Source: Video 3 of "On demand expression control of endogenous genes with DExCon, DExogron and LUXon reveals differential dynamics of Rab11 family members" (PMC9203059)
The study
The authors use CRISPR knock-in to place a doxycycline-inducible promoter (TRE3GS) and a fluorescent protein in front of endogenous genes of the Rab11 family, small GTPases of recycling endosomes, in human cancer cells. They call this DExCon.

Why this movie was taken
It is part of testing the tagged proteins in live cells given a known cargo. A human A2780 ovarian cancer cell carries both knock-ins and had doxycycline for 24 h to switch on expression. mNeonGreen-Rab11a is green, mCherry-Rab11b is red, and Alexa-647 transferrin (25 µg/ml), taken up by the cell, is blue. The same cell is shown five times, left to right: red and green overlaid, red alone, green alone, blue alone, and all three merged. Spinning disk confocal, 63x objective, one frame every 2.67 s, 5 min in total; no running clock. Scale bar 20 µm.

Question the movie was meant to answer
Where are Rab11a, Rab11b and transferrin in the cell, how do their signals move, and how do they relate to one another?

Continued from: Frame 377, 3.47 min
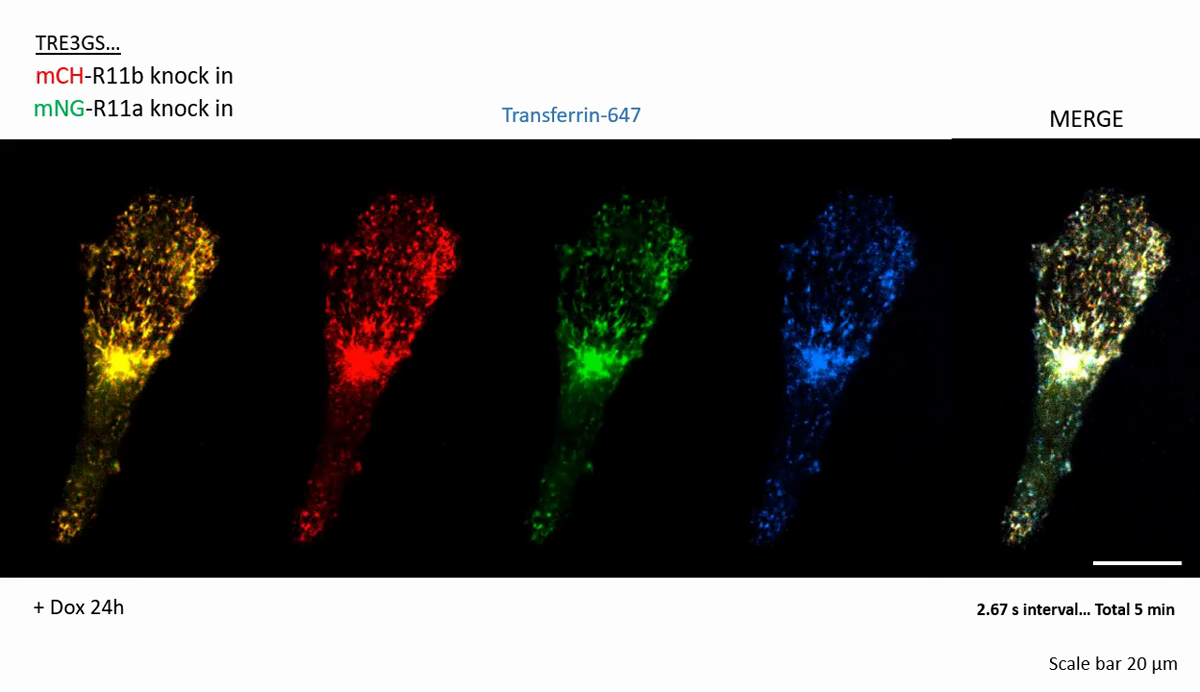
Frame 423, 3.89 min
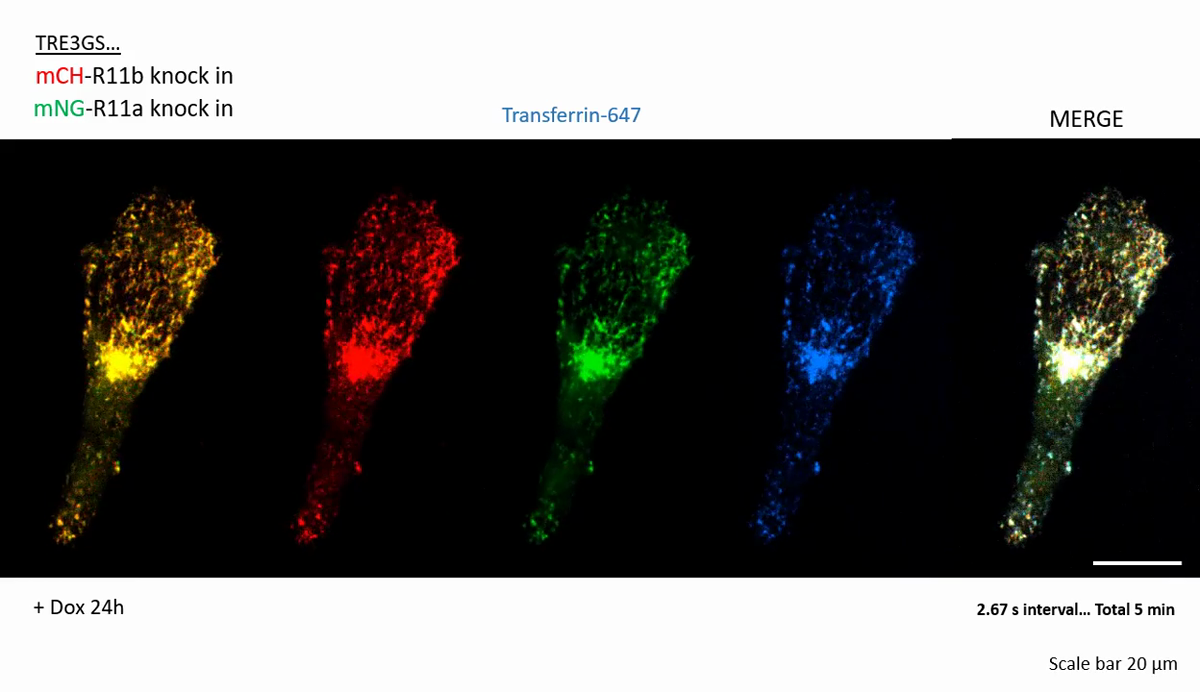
The recycling compartment draws its fan into a denser tuft around the satellite body, close against the anchored core. The radial streaks and the ragged body persist through most of the interval, then end as a crowded, irregular group on the broad-end side. Rab11a, Rab11b and transferrin gather there together, so shared, cargo-bearing tubules have probably shortened or bunched toward the converging microtubules.

Beyond the tuft, the middle of the broad end keeps thin streaks, in only slightly smaller number, while a row of puncta carrying both Rab11s and transferrin lines the margin opposite the retention site. Carriers may be following microtubules along that edge; some of these puncta hardly move, so others may be held there. At the retention site, Rab11-positive pieces briefly align into a long streak along the margin, then break into scattered puncta, so carriers there are still moving. The tail-edge spot stays put and, dim and spread until about 3.7 min, becomes compact and bright again in all three signals. Its pieces may have drawn together, or focus may have shifted; the tail-tip puncta are looser.

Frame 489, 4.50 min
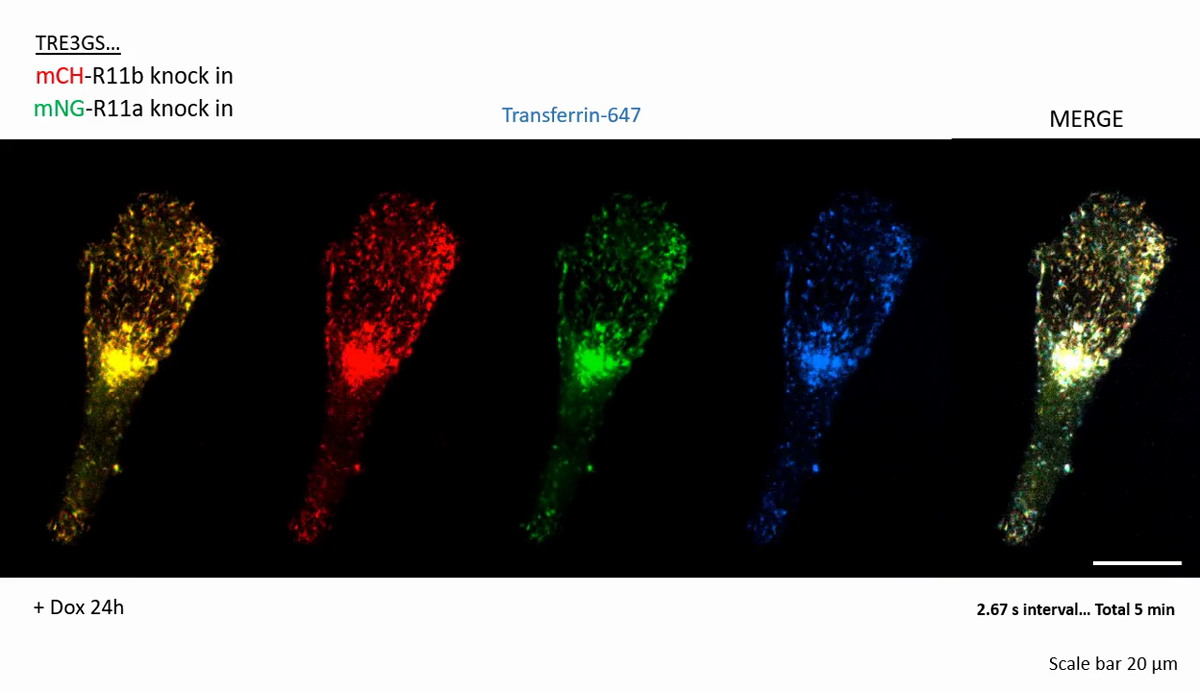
The cell is lining up recycling carriers along the margin opposite the retention site, while the core of its recycling compartment stays anchored. The row of separate puncta there fills in over roughly the last 20 s and ends as a thin, nearly continuous line, outlined by Rab11a, Rab11b and transferrin. Its persistence supports the earlier suggestion of a track along that edge: probably a long tubule, or successive cargo-bearing carriers on one microtubule bundle, which this resolution cannot separate.

Beside the core, the satellite body stands out from the tuft again. It is a compact patch for most of the first 20 s, loosens, and ends compact on the broad-end side, carrying all three signals. Its lasting position within the changing streaks fits a kept membrane hub better than a chance gathering. Farther out, the long streaks of the middle shorten into scattered pieces, perhaps as tubules break up or leave the section. The retention site keeps both Rab11s and cargo, and the tail-edge spot holds, compact and bright.

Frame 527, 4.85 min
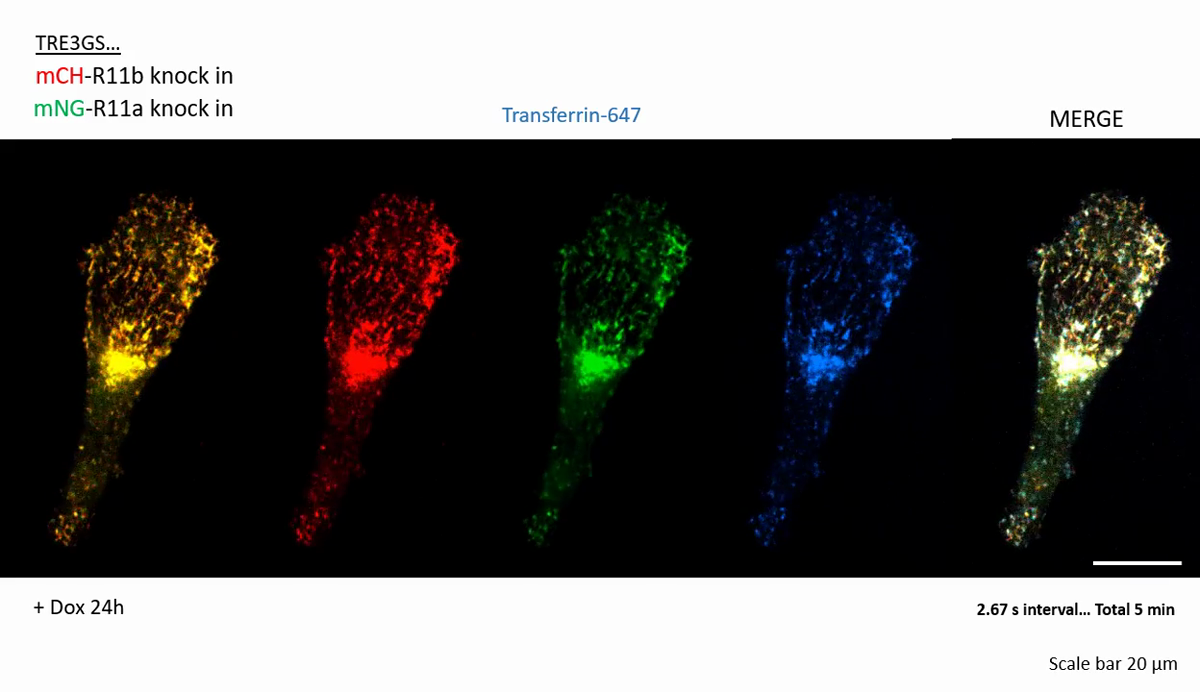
The tail-edge spot, long the most stationary cargo-bearing membrane, is released and carried toward the core. Early in the interval it stretches along the tail margin and moves about 5 µm in two images, at roughly 0.9 µm/s, a speed that fits a microtubule motor. A fainter, elongated punctum continues a little farther along the edge. In the first moving image Rab11b trails, transferrin lies between and Rab11a leads. The signals overlapped while the spot stood still, so this probably reflects sequential capture of one fast carrier rather than sorting. Dynein is a likely driver if microtubule minus ends lie at the core. In other cells, myosin-Vb tethers peripheral endosomes against such inward transport (PMC2533098), and loss of a tether could explain a long hold followed by a sudden run. Only faint puncta remain on a slight bulge at the old site.

The broad end then shows longer, partly linked streaks, many pointing toward the core. At the retention site, all three signals form a more branched band. The near-continuous line on the opposite margin lasts most of the interval and begins to bead at the end. Beside the anchored core, the compact patch keeps its place among short streaks.

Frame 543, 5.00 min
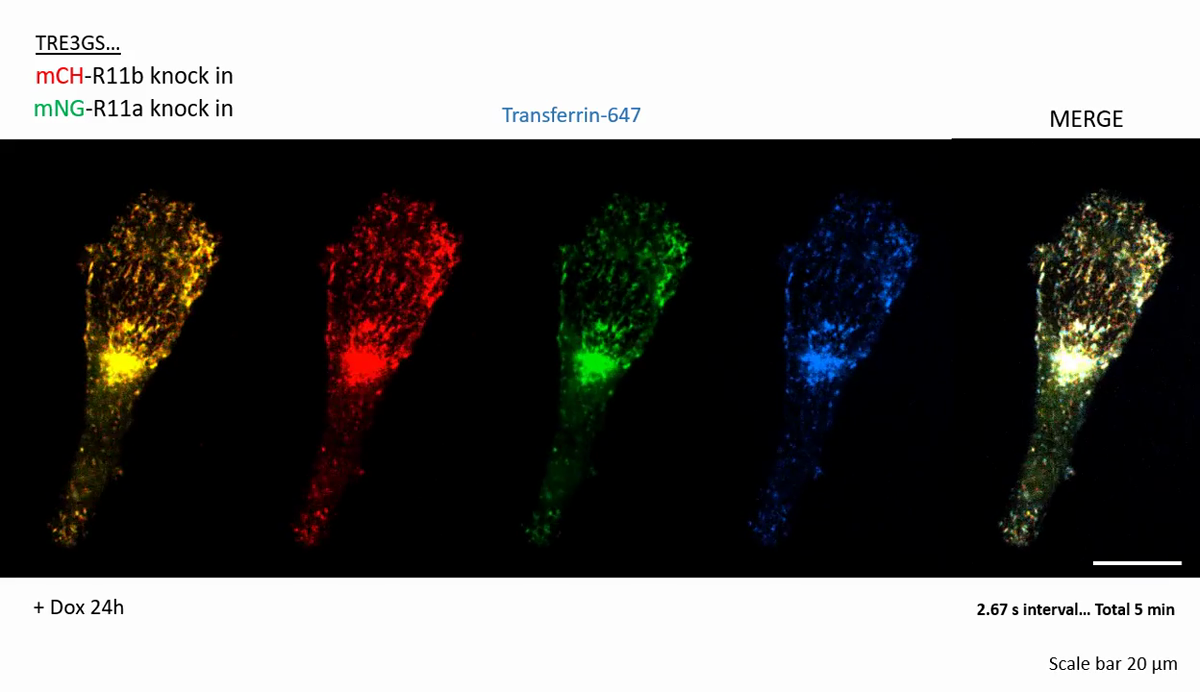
The recycling compartment ends the movie with its core still anchored and its edge still exchanging membrane. Over these 9 s the satellite body stays compact on the broad-end side while the short streaks beside it crowd into a tuft. Rab11a, Rab11b and transferrin all mark this area, so shared tubules have probably bunched around it again.

In the broad end, the linked streaks separate within about 5 s into shorter, roughly parallel pieces pointing toward the core, as if tubules broke or carriers spaced out along microtubules; no fission is resolved. On the margin opposite the retention site, short rods persist through the last frames, while the retention site keeps all three signals. Faint puncta on the tail bulge become slightly clearer; since the original spot left as a moving carrier, these are probably other membranes gathering there.

Across five minutes, both Rab11s and cargo largely share a stable centre and fast-changing periphery. Transferrin outside the core dims by about a quarter and Rab11b much less, which bleaching or cargo leaving the cell could both explain. Overlap alone does not show that either Rab11 drives recycling.

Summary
Transferrin receptors carry transferrin into the cell and return it partly through recycling endosomes, where GTP-bound Rab11 recruits motor and tether effectors. Rab11a, Rab11b and transferrin are already concentrated at 0.00 min in one cluster where the broad end narrows, probably the pericentriolar recycling compartment. Its core stays anchored for five minutes while its broad-end edge remodels irregularly. Two lobes sit just off the core at the start. The smaller frays by about 1.13 min; the larger keeps its place throughout and changes shape: round by 1.85, ragged at 2.20, a loop at 2.47 and again by 2.95, a small body within a fan at 3.47, and compact again from about 4.0. Streaks pointing toward the core suggest transport along microtubules, which are unlabelled. One side margin holds a dense patch of carriers from about 0.68 min onward; the opposite margin lines up puncta by 3.89 and a thin line by 4.50. A tail-edge spot, nearly fixed for four minutes, runs toward the core soon after 4.50 at about 0.9 µm/s. Focus shifts may contribute to some of the other changes.

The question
The movie answers this partly. It answers location well: both Rab11s and transferrin share the core, its changing edge and many peripheral structures throughout (0.00 to 5.00 min). The lobe at 1.13 and loop at 2.47 show the shared membranes best, because all three signals change together; inside the core, the Rab11b and transferrin displays are partly saturated. Overlap is incomplete: roughly a quarter of tail spots are transferrin without clear Rab11, and a similar share of streaks over the probable nucleus are Rab11 without clear transferrin, though display thresholds affect these shares. Rab11a is almost never seen alone. Movement is answered in outline: a stable centre, and a periphery in which about half the fine pattern is replaced in 20 s. One carrier with both Rab11s and cargo clearly moves toward the core after 4.50; its channels separate in a fixed order along the path, which points to sequential capture, so separation of other fast carriers need not mean different contents. Net cargo flow remains unknown: transferrin outside the core falls by about a quarter, through bleaching, export or both. Co-localisation does not show that either Rab11 drives recycling.

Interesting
1. One satellite body just off the core lasts five minutes while opening, looping and closing (1.85, 2.20, 2.47, 2.95, 4.00 min). Opposing motors may stretch and fold a tubule cluster. I am confident that it persists and is reshaped, not of the cause. Fast volumetric imaging with labelled microtubules, plus acute dynein or kinesin inhibition, would test this.

2. The tail-edge spot is held for minutes, then runs toward the core soon after 4.50 min with both Rab11s and transferrin. A patch on one side margin is retained without such a release. Tethering, for example by myosin-Vb as in other cells (PMC2533098), could explain both. I am confident of the run, unsure of the tether. Acute myosin-V or dynein inhibition, with actin labelled, would test it; TIRF imaging with pH-sensitive transferrin receptor would test for fusion at the margin.

3. Streaks fan into the broad end, across a rounded zone lacking the smooth Rab11 haze that fills the tail and far front. That zone is probably the nucleus, so carriers there would pass above or below it, and the haze is probably inactive cytosolic Rab11. I am fairly sure of the haze pattern, less of its meaning. A nuclear marker, optical sections and FRAP of the haze would test it.

